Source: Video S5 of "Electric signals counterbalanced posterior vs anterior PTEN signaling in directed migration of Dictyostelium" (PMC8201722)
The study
The authors apply direct-current electric fields to developed (starved, cAMP-pulsed) Dictyostelium cells, film them, and test what PTEN, myosin II, PIP3 signalling and actin do in electrotaxis, which is directed migration in an electric field.

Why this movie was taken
It is the drug-treated condition in a set on PTEN-GFP cells in a field (field alone, field with latrunculin A, after drug washout). Latrunculin A blocks actin polymerization. The cells express human PTEN-GFP, shown as grey-scale fluorescence; brighter means more PTEN-GFP. Single panel. The printed "+", arrow and "-" mark the anode (left), the cathode (right) and the field direction. The methods give 20 s per frame for GFP imaging, but there is no printed clock or scale bar. The field strength, the host strain (wild type or pten-null) and the times of drug addition and field onset are not stated for this movie.

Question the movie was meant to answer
With actin polymerization blocked, how is PTEN-GFP distributed between the cytosol and around the cell edge in an electric field, and do the cells change position?

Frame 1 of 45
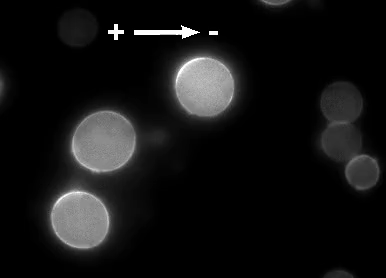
These are developed Dictyostelium amoebae, whose directed crawling depends on polarity lipids and an actin motor. PI3-kinase makes PIP3, which promotes actin-driven protrusion at the front. PTEN converts PIP3 back to PIP2, and in migrating cells it is known to bind the membrane at the rear and sides, confining PIP3 to the front. In fields, developed wild-type cells typically crawl toward the cathode. Latrunculin A sequesters actin monomers, so the experiment separates two questions: can the field still bias PTEN on the membrane, and can cells still move without new actin filaments?

The drug has probably already acted, since every cell is a smooth disc with no pseudopod or elongated axis, as expected once the cortex can no longer push or hold a polarized shape. PTEN-GFP occupies two pools: a substantial, fairly even cytosolic one and a thin membrane-associated one, seen as a brighter rim around the strongly expressing cells. The rim is nearly complete but uneven, somewhat stronger on parts of the anode-facing half in the three brightest cells. One frame cannot show whether the field caused this, because its onset is unknown. The large differences in total fluorescence between cells probably reflect expression level, and focus may contribute.

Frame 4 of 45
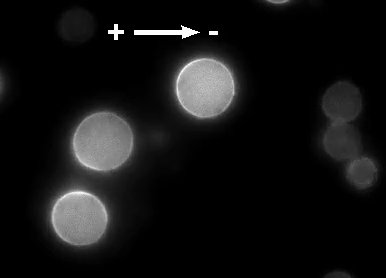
Over about a minute (at 20 s per frame), the cells hold their positions: none extends a pseudopod or moves steadily toward the cathode, as expected when latrunculin A removes the actin motor. PTEN-GFP still binds the membrane, so this association does not need new actin filaments, but its distribution around the edge is not fixed. The uppermost bright cell's sharp crescent on its upper anode-facing edge spreads into a fainter, broader anode-side band. The middle cell stays strongest along its lower anode-facing edge, and the bottom cell along its top, toward its neighbour, and upper anode side. These arcs point in different directions, yet in all three cells the anode-facing rim remains roughly 15–30% brighter than the cathode-facing rim. Local PTEN binding and release could place the arcs separately; a weak field bias is also possible, but three cells over one minute cannot separate them.

The middle and bottom cells become slightly smaller and rounder in outline, perhaps from further relaxation of the cortex, although a small focus shift would look similar, and the small cell's blurring edge favours that.

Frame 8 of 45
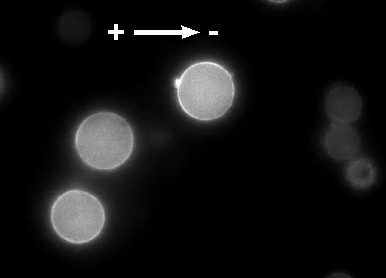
The cells still cannot crawl: over about 80 s none extends a pseudopod or makes net headway toward the cathode, while PTEN-GFP keeps both its cytosolic and membrane pools. The middle cell's lower anode-facing arc and the bottom cell's neighbour-facing arc fade, leaving nearly even rims. The uppermost cell differs: its anode-side rim strengthens around frame 5, eases by frame 7, and is still about a quarter brighter than its cathode side at frame 8. Patches that fade in two cells while one persists fit local PTEN binding and release in each cell better than a strong polarity imposed on all of them by the field.

The uppermost cell also gains a small knob, bright with PTEN-GFP, on its upper anode-facing edge by frame 7; it sits closer to the anode pole one frame later. It could be surplus membrane gathered into a fold or bleb where the cortex is weak, and stacked membrane alone could make it bright. A vesicle on the surface is also possible. Its shift may mean it slides along the membrane or that the loosely attached cell rolls. It is not a pseudopod, since the cell body does not follow it.

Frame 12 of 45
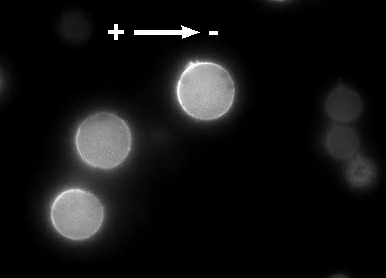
The cells still lack a working motor, and none crawls, but PTEN-GFP now becomes more unequal around the membrane. The uppermost cell's anode-side rim strengthens to about one and a half times its cathode side by frame 12. The bottom cell's rim strengthens on its upper anode-facing side from about frame 10 and thins on the cathode-facing side by frame 12. The middle cell remains weakly rimmed, with only a slight lower anode-side excess. PTEN may bind more stably on the anode side without new actin filaments, but three cells of such different strength and an unknown field onset cannot establish that the field is the cause.

The uppermost cell's knob flattens into a thickened stretch at the anode pole by frame 9. The thickening then lies progressively higher on the anode-facing edge and rises into small irregular protrusions near the top by frame 12. This is probably one patch of folded membrane that flattens, shifts back and rises again, though a new bleb cannot be excluded. Darker patches in the cytosol near this cell's edge at frames 11–12 are probably vacuoles that exclude PTEN-GFP. The middle and bottom cells narrow by only about 2%, which a focus change could explain, while the bottom cell drifts slightly upward toward its neighbour.

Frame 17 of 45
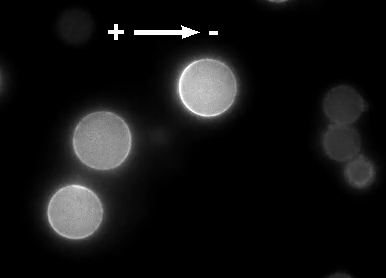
The cells remain stationary discs without new actin filaments, and PTEN-GFP keeps changing position around the membrane instead of settling into one pattern shared by all cells. The uppermost cell's asymmetry now reaches its strongest, with the anode-side rim about 1.7 times the cathode side around frame 16; the bright band then extends down toward the bottom by frame 17. The bottom cell's upper anode-side arc weakens, and by frames 16–17 its brightest stretch is near the top, toward its neighbour. The middle cell's anode-side rim brightens around frames 14–15, then evens out. Local binding and release, or cell rotation, could explain such shifting patches, so strong anode bias is again confined to one cell.

The uppermost cell's small protrusions disappear by frame 15, consistent with reversible folds or blebs, and a dark patch, probably a vacuole, stays near its cathode side at frames 14–15. The cells drift only slightly, the uppermost upward and toward the cathode and the bottom upward and toward the anode, which suggests movement of loosely attached cells, not electrotaxis. The middle, bottom and dim cathode-side cells also widen slightly while the smallest dim cell sharpens; a focus shift therefore probably explains much of the size change, making fluid movement across the membrane a less likely cause.

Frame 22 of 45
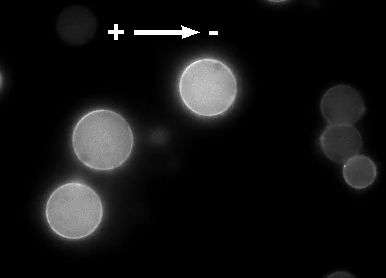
PTEN-GFP gathers briefly on the anode side of all three bright cells and then spreads out again, while the cells, without new actin filaments, still make no progress toward the cathode. The uppermost cell's strong anode-side rim holds through about frame 19 and then weakens, remaining only about a fifth brighter than the cathode side by frame 22. The bottom cell's anode side brightens around frame 19 and evens out by frame 22. The middle cell, even at frame 17, gains a lower anode-side arc that peaks at about 1.4–1.5 times its cathode side at frame 21 and has largely faded a frame later. The overlap near frames 19–21 would fit a weak field bias, but the peaks are not synchronous and none is stable, so local PTEN binding and release could produce it too.

The uppermost cell forms a bright knob on its lower anode-facing edge at frame 19 that is gone one frame later, again fitting a brief fold or bleb. By frame 22 it and the middle cell each show a darker cytosolic patch near the edge, probably a vacuole that excludes PTEN-GFP, possibly a contractile vacuole. A middle dim cathode-side cell gains a bright spot on its anode-facing edge by frame 22. The middle and dim cells widen slightly; swelling is possible, but the sharper edges of the dim cells suggest that focus contributes.

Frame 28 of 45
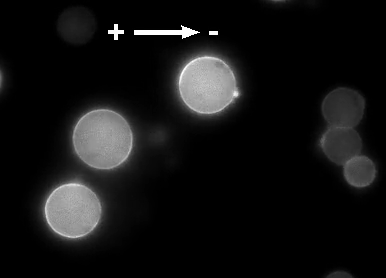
Without new actin filaments, the cells still cannot crawl, but their membranes keep reshaping locally. The uppermost cell forms a PTEN-GFP-bright knob on its lower cathode-facing edge at about frame 23, which wavers up and down, becomes more prominent and lies nearer the cathode pole by frame 28. It outlasts the cell's earlier knobs, yet the cell body does not follow it, so it still fits a fold, bleb or attached vesicle. The dark cytosolic patch fades and is back in nearly the same place at frame 28; if it is the same vacuole, the knob slid along the membrane and the cell did not roll. Its return would suit a contractile vacuole refilling, although movement through focus could look similar. The middle cell has a knob on its lower anode-facing edge at frame 25, reduced to a slight bump by frame 27, and a dim cathode-side cell keeps the bright spot on its anode-facing edge.

PTEN-GFP concentrates into an upper anode-side arc in the uppermost cell, without a net gain in the anode-to-cathode difference. The bottom cell becomes about a quarter brighter on its anode side, with a further bright stretch at the top, while the middle cell loses its weak anode-side excess and is even by frame 28. Two cells biased toward the anode and one not hint at local PTEN retention, but do not establish a field response.

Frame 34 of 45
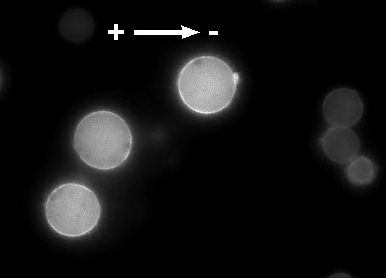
Without new actin filaments, the cells still do not crawl, and PTEN-GFP stays on the membrane with no shared field-aligned pattern. The uppermost cell's rim is almost even at frames 30–31, then becomes brighter again, with its strongest stretch moving from the anode side to the lower anode side and bottom by frame 34. The middle cell instead becomes brightest along its lower cathode-facing edge, by about frame 31 and through frame 34, and the bottom cell loses its anode-side excess and much of its top arc. Opposite biases in neighbours exposed to the same field favour local PTEN binding and retention over field-imposed polarity.

The uppermost cell's knob shrinks at frames 29–30, enlarges at the cathode pole, flattens into a bright thickened stretch by frame 33, then gathers into a knob above the pole. Such reshaping fits folded or blebbing membrane better than an attached vesicle. The cell's dark patch, probably a vacuole, fades and reappears near the top, then farther around toward the anode side. From about frame 31 the knob, the dark patch and the brightest rim all shift in the same rotational sense, so the cell may be rolling and carrying its PTEN-rich membrane with it.

The smallest dim cell's edge becomes ragged, from small membrane projections or focus change.

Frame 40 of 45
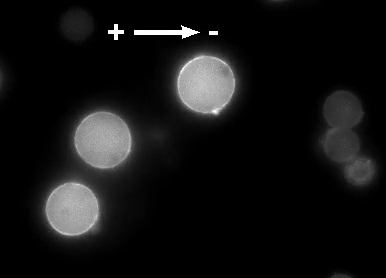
The uppermost cell probably rolls in place, now in the opposite sense, since without new actin filaments it grips the surface weakly. Its PTEN-GFP-bright knob reverses direction, passing from above the cathode pole down the cathode-facing edge and almost to the bottom by frame 40. The dark, vacuole-like patch fades at frames 36–37, then reappears near the top and on the cathode side, shifted in the same rotational sense. The strongest stretch of rim also moves that way, from the bottom at frame 35 back to the anode and upper anode side by frames 38–40. Three features moving together support rolling, although a second patch at frame 39 and the knob's abrupt shift at frame 36 leave room for new structures.

PTEN-GFP stays on the membrane and in the cytosol. The uppermost cell's rim differs little around the edge by frame 40, and the middle cell's lower cathode-side arc fades, so no shared field-aligned pattern has emerged. The bottom cell has a bright spot on its lower cathode-facing edge at frame 35 that becomes a knob by frame 37 and a faint outer bulge by frame 40; the cell body does not follow, fitting a transient bleb or fold, not a pseudopod. No cell makes steady progress toward the cathode.

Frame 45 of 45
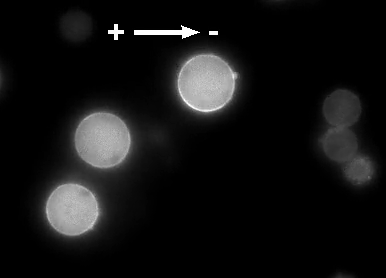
The uppermost cell probably rocks back and forth in place: without new actin filaments it cannot grip and crawl. Its PTEN-GFP-bright knob reverses again, climbing from near the bottom through the cathode pole at frame 44 to just above it, smaller and dimmer. Its strongest rim shifts from the anode side at frames 42–43 to the lower anode side and bottom by frame 45, in the same rotational sense. This favours membrane carried by rolling, although PTEN rebinding elsewhere could look alike; the dark patch fades by frame 42 and cannot settle it.

The bottom cell's bulge shrinks, but a small knob remains on its lower cathode-facing edge at frame 45, and the middle cell shows a similar small knob from frame 41 to 44; both fit folds or blebs. A probable vacuole enlarges near the bottom cell's upper cathode side.

Through the end, PTEN-GFP occupies both cytosol and membrane, with near-complete rims. The uppermost cell is still brighter on its anode side, but the middle and bottom cells are not, so no lasting field axis is shared. No cell makes directed headway. Membrane binding therefore tolerates the drug, whereas migration does not. In the companion movie without drug, elongated cells concentrate PTEN-GFP at mainly anode-facing rears; nothing that focused appears here. With unknown field onset and few cells, a weak residual bias cannot be ruled out.

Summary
In crawling Dictyostelium, actin pushes the front out, while PTEN on the rear and side membrane converts PIP3 back to PIP2, confining PIP3 to the front. Here latrunculin A withholds actin monomers, and the cells are already smooth, unpolarized discs at time 0. They stay that way for about 14.7 min (45 frames at 20 s), forming no pseudopods. PTEN-GFP occupies a fairly even cytosolic pool and a thin, near-complete membrane rim throughout. The rim's brighter patches change. The uppermost cell is brighter on its anode side in every frame, but by very different amounts: most at about 5 min (roughly 1.7 times the cathode side), almost even at about 10 min, and brightest below at the end. The middle and bottom cells show a weaker, intermittent anode-side excess during the first 9 min; the middle cell is then strongest on its lower cathode side at about 9–12 min, and the bottom cell loses its anode-side excess by about 10 min. Local binding and release, or rotation of weakly attached cells, could explain this. Small PTEN-GFP-bright knobs, probably folds or blebs, come and go; one on the uppermost cell persists from about 7.3 min and shifts around its edge.

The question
With actin polymerization blocked, PTEN-GFP is found both in the cytosol and around nearly the whole cell edge, with uneven patches but no lasting pattern shared along the field (frames 1, 8, 22, 34 and 45). The cells change position only slightly: the bottom cell shifts about a fifth of its diameter, upward and slightly toward the anode, while others shift less and in different directions. None migrates toward the cathode. In the companion movie without drug, elongated cells carry concentrated PTEN-GFP at mainly anode-facing rears, and nothing comparable forms here. The movie answers clearly for membrane binding and directed movement under the drug, but only partly for cause: with three measurable cells and no stated field onset, it cannot exclude a weak residual field bias.

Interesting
1. The uppermost cell's knob, dark patch and brightest rim shift around its edge in the same sense at about 10–11 min and together in the opposite sense at about 11.7–13 min; knob and rim then reverse again. The cell may rock because it grips weakly, carrying its PTEN-rich membrane with it. Confidence is moderate; surface-bound beads and field-off controls would separate rolling from membrane sliding.

2. PTEN-GFP-bright knobs form without new actin filaments. They could be stacked membrane, blebs or local PTEN enrichment. Confidence is moderate that they are membrane structures, low for enrichment. A co-expressed membrane marker would give a PTEN-to-membrane ratio; an osmotic shift would test pressure-driven blebbing.

3. Anode-side brightening is sustained in the uppermost cell and, for the first 9 min, weak and intermittent in its two neighbours, which later even out or reverse. It could reflect a weak field effect, rotation, or spontaneous patterning: in other latrunculin-treated cells, PIP3 domains that exclude Dictyostelium PTEN arise without directional preference [PMC6203803]. Confidence in a field effect is low. Field reversal with a PIP3 reporter and rim measurements across many cells would test it.

4. The clear rim is itself notable if the fusion is human PTEN, because human PTEN in latrunculin-treated pten-null cells elsewhere showed no detectable membrane localization [PMC6203803]. Construct, host strain or expression level may explain the difference; expressing both PTENs in one strain would test it.

